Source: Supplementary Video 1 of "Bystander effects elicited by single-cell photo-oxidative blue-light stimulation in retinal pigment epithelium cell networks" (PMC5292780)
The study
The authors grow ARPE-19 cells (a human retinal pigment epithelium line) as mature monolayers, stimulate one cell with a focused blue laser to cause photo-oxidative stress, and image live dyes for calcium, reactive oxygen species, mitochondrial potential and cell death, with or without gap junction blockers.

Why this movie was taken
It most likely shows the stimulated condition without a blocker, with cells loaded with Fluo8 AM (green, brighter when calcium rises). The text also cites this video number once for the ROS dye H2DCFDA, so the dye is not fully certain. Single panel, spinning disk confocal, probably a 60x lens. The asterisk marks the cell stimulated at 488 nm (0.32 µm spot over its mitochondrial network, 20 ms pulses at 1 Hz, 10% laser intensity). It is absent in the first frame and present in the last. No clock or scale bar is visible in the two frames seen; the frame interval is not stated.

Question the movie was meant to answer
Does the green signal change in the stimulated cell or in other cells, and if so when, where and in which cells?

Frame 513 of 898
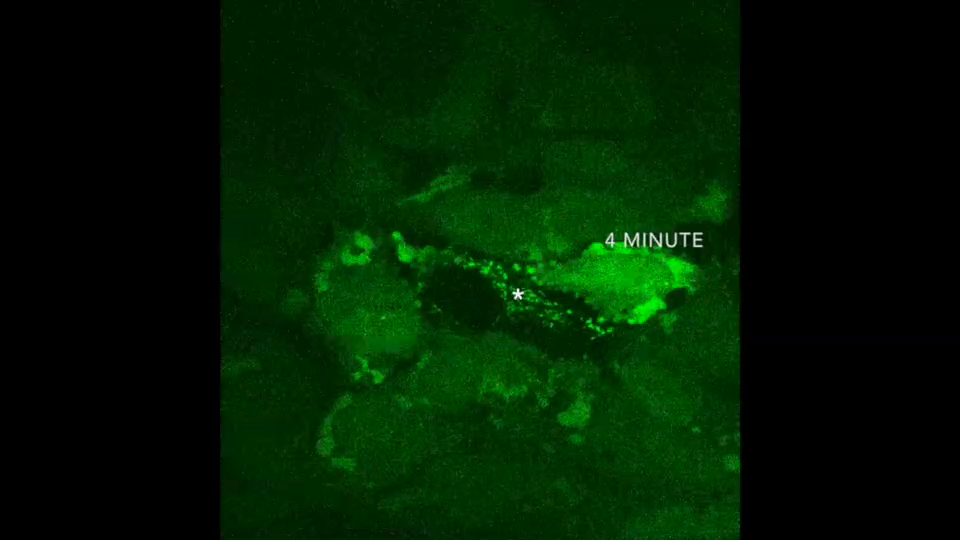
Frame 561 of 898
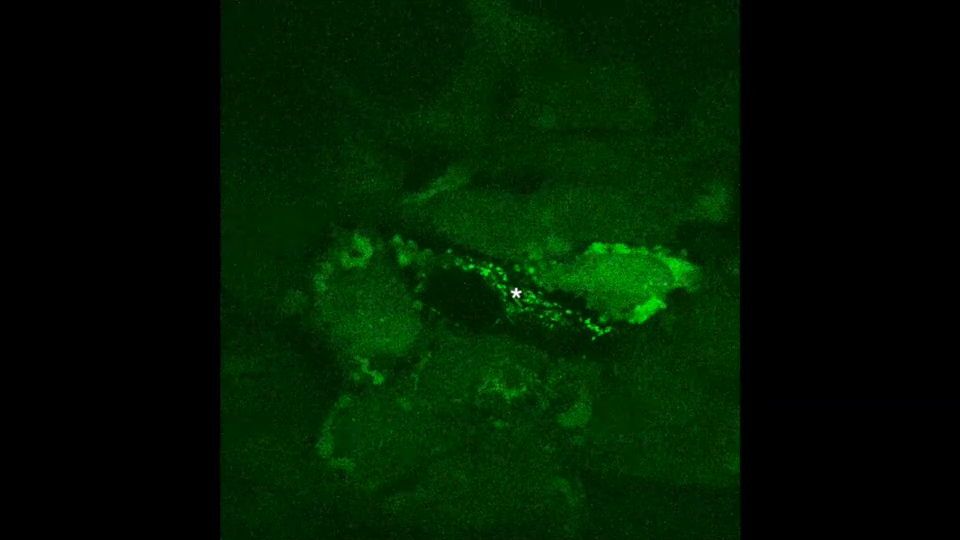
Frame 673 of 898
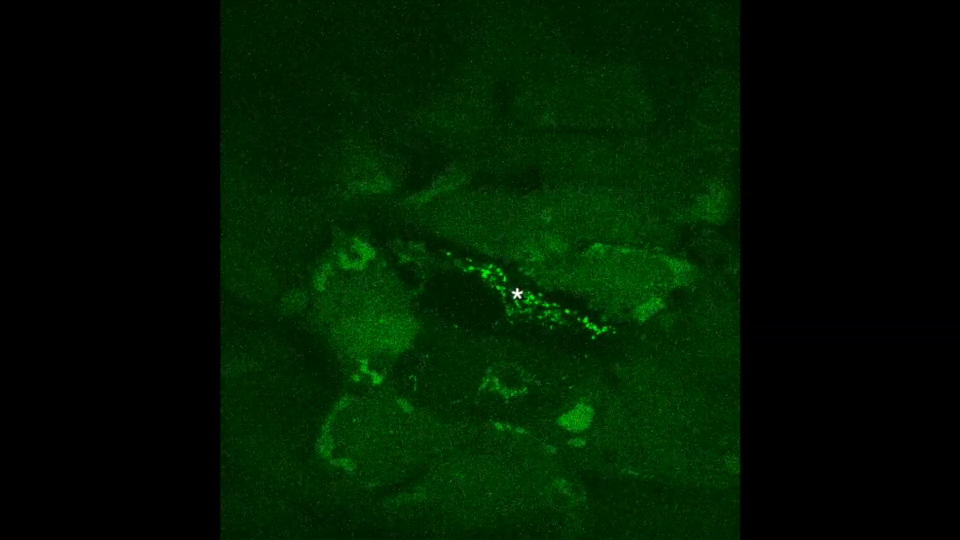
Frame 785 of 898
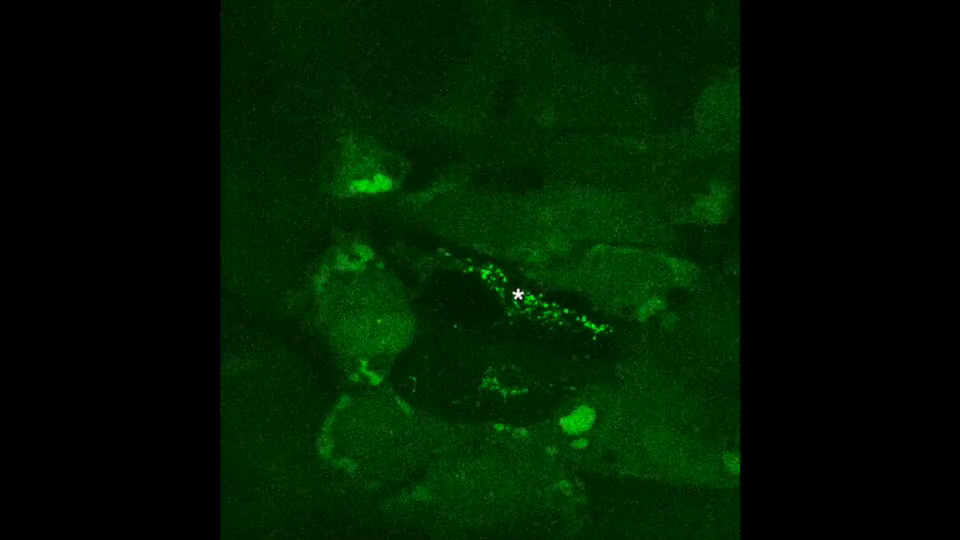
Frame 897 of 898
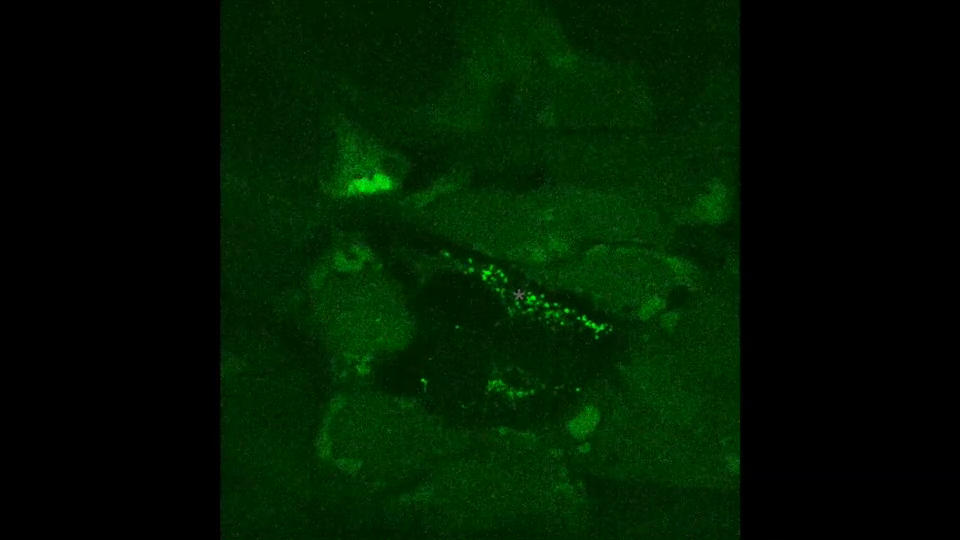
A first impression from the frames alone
An unirradiated neighbour later comes to share the stimulated cell's end state: calcium rise, darkening below rest, retained perinuclear network. Seen: this cell brightens from about frames 180-201, declines, shows a network around its nucleus from about frame 487, then darkens below its own resting level. By frame 897 it is hard to separate from the stimulated cell except for granules. The source passed through a similar sequence much faster (peak near 129, dark nucleus by about 257-282). Clearing calcium should return a cell to rest, not below it. Inference: cytosolic dye was lost or extruded while organelle dye stayed, perhaps because injury was passed to this one neighbour. Bleaching alone is a poor fit because nearby cells do not darken this way. Death is not shown.

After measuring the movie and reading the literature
One neighbour dims below rest, already plotted
After one cell is hit with blue laser light, one of the four touching neighbours measured brightens, then dims below its starting level while a thread-like network inside it stays lit, as in the hit cell; the paper appears to plot this very cell falling below its start but does not comment on it.

First what is missing: this one-channel movie has no calcium-insensitive dye and no death dye, so the cause of the darkening cannot be tested in it. The effect did not repeat in either of the two other movies measured.

The observation itself holds for one cell. Of seven responding unirradiated cells measured, four of them touching the stimulated cell, one ends below rest. This cell, below the stimulated one, starts at about 47-55 grey levels, peaks near 160-200, then dims smoothly and crosses its resting level at frames 613-653. It ends at 0.68-0.74 of rest; the stimulated nucleus ends at 0.50. Its network stays above rest and appears by about frame 440, earlier than reported. The six others end at 1.12-1.41 of rest, and one large dark patch covers just these two cells. That speaks against bleaching. A local shift of 2-6 px late in the movie, and a changed sharpness index, leave some room for movement or focus.

Dye loss, with dye kept in calcium-loaded mitochondria, is my best guess (about 60%), not a result. The mitochondrial identity rests on the authors' TMRM overlap in another field. Calcium falling below rest is the main rival. The right neighbour had a longer rise and did not end dark. Passed-on injury and death are not shown: dark-nucleus neighbours in Fig. 4a still hold TMRM at 12 min.

In the Fluo8/TMRM movie none of eight regions fell below rest, though the nearest neighbour was still falling, and green was also lost in a patch at a distant cell. In the blocker movie the main loss is at the stimulated cell. Fig. 4a stills, by eye, show dark neighbour nuclei.

The paper already has this. Fig. 3a outlines this cell as cell 1, and Fig. 3c plots a cell 1 dropping below its start to the stimulated cell's level. The text says all cells return to an elevated plateau, which that trace contradicts. Nothing I read discusses the fall; some figures and snapshots of the paper were not opened. Outside it, focal photodamage with impaired membrane integrity in bystanders within 15 minutes is published (PMC6829494). What remains is an unremarked detail in one cell.

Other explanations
1. Calcium below its resting level, e.g. taken up by mitochondria (about 20%): for, network brightens as cytosol dims, and B's resting signal was on the high side; against, near-background end level. The authors' account stops at mitochondrial uptake.
2. Movement, thinning or focus (about 10%): for, late local shift of 2-6 px and changed sharpness index; against, six other neighbours do not darken, and B crosses rest by about frame 650 while shift was 2 px or less at frame 700.
3. Dye drained through gap junctions into the leaky stimulated cell (about 6%): for, B touches it; against, 3 of 4 touching neighbours do not drain, and B's left part dims without a persistent gradient.
4. Bleaching (about 4%): field median rises and the right neighbour, bright for longer, ends above rest; faster bleaching of bright dye in B alone is not excluded.
5. Stray stimulating light: B does not rise with the stimulated cell but about 80-90 frames later, against it as first cause; cumulative dose was not tested.

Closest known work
Nearest: PMC5292780 (source; opened). Same: this cell outlined and apparently plotted below its start, mitochondrial network in neighbours, later bystander death. Left over: the fall below rest is not remarked on, and the text says the opposite.
PMC6829494 (opened, passages): single-cell photosensitiser activation in B16-F10 cells; calcium wave, bystander mitochondrial calcium uptake, membrane integrity impaired within 15 min in hit and surrounding cells. Differs: cell type, sensitiser, radial spread rather than one neighbour.
PMC5680572 (opened): authors' summary; same sequence, no dye-loss remark.
PMC4496347 (opened, passages): focal photodynamic injury, gap junctions, bystander apoptosis; no indicator loss in passages read.
PMC7771078 (opened, passages): laser-killed heart cell loses calcium-dye signal, used as a death sign; neighbours rise and mostly recover.
PMC11023258 (not opened; search result only): laser membrane disruption and calcium waves in corneal epithelium.

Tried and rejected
Bleaching: field median rises. Drift: 2 px or less to frame 700, then a local 2-6 px shift. Focus: sharpness index rises in all regions, confounded by bright structures, not decisive. Gradient inside B towards the stimulated cell: none persistent. Smooth, non-oscillating decay as a mark of B: rejected, the right neighbour also has a long rise without ending dark. Exact timing: minute labels, figure times and the 450-s plot do not agree, so frames are given. Two scripts stopped early: Video 4 measurement lost, never redone. Folder other6 listed, not used.

